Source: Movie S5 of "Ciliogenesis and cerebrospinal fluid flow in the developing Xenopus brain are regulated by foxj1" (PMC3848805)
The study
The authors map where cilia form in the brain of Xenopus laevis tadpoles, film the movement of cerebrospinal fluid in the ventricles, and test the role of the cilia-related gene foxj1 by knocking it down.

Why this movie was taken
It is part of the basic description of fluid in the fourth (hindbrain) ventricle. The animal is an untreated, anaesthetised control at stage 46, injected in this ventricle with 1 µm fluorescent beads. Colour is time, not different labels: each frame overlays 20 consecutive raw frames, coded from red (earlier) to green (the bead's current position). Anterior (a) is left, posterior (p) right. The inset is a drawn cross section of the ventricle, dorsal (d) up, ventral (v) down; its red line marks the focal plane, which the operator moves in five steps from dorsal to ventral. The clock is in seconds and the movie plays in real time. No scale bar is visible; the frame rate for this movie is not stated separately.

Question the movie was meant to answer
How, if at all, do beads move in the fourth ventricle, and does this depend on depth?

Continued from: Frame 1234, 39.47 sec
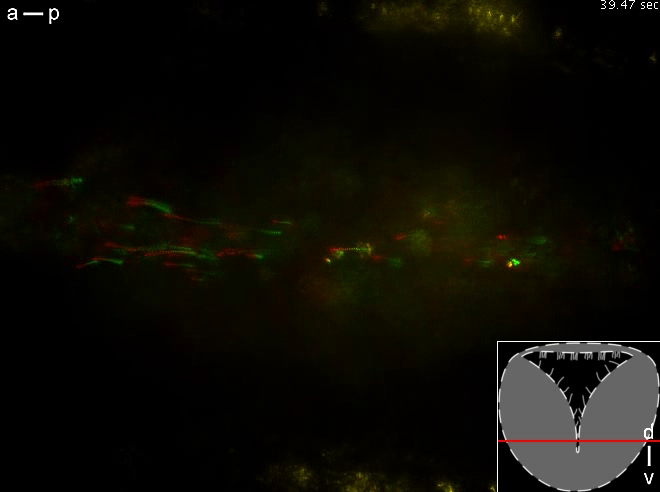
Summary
The fourth ventricle circulates its fluid as a layered, probably overturning loop. Under the roof (about 3.4–9.6 s), beads from both sides and the posterior end converge on the midline and run anteriorward. Spacing widens as they leave the walls, so fluid there accelerates. At the front, counter-rotating whorls turn some fluid back. Slightly deeper (10 s), the stream still runs anteriorward at about half that speed, then splits (10.6–15.6 s), with hairpins and posteriorward flow on one side and anteriorward flow on the other. By 20.6 s, fluid runs posteriorward and fans toward the walls, mirroring the dorsal pattern at about 40% of its speed; trails part at the front and meet near the posterior tip, suggesting sinking and rising there. It continues posteriorly in straighter files at 25.6 and 30.5 s. In the keel (35.5–39.5 s), sparse beads run posteriorly in a narrow band at roughly half that speed, some wobbling or caught. Roof cilia probably drive the dorsal stream and confinement forces a return. Cilia on the floor and walls probably help: in roof-free explants from the same study, beads still move posteriorly. No cilia were resolved here. Beads injected into other Xenopus larvae show the same dorsal and ventral directions and rise along the walls (PMC3350447).

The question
Beads move in directed, persistent streams, and direction depends on depth: anteriorward beneath the roof (5.68, 9.62 s), mixed at the intermediate level (10.58, 15.57 s), posteriorward deeper (20.56–30.54 s), and slower posteriorward in the keel (35.54, 39.47 s). The movie answers this clearly for direction in this animal. Because focus moved only dorsal to ventral, depth and time are not fully separated. However, each pattern held through bead turnovers and changed with refocusing, which favours depth. Relative speed is also answered: a trail lasts about 0.4 s at every depth, and roof, return and keel streams move in a ratio of roughly 1 : 0.4 : 0.2. Absolute speed is not, without a scale. The motor is not tested here; in the study's knockdown movie, foxj1-depleted animals show much shorter bead runs at the roof.

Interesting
1. The front whorls look unequal, the larger lying on one side (7.50–9.62 s), and the intermediate level flows in opposite directions on its two sides (10.6–15.6 s). I am fairly sure of both, but a tilted animal could produce either. Mapping flow in many level-mounted tadpoles would separate tilt from true asymmetry, and dye clearance would show whether whorls retain secreted molecules.

2. Streams show no obvious shared pulse or reversal, although heartbeat contributes to ventricular fluid movement in zebrafish. In Xenopus tropicalis at this stage, removing the heart left flow speed and direction unchanged (PMC7731788), so steady ciliary drive is likely here too. Small pulses could escape detection. Cilia may not be the whole motor: foxj1 morphants in another study kept a slowed posterior flow, perhaps from secretion (PMC6470164).

3. In the keel, a travelling bead stops and jiggles while neighbours pass, and others swing in small arcs (39.47 s). The ventral fluid is therefore slow but not stagnant, and beads probably meet walls or beating cilia. The arrest is clear; its cause is uncertain. High-speed imaging of labelled floor cilia together with beads would test this.

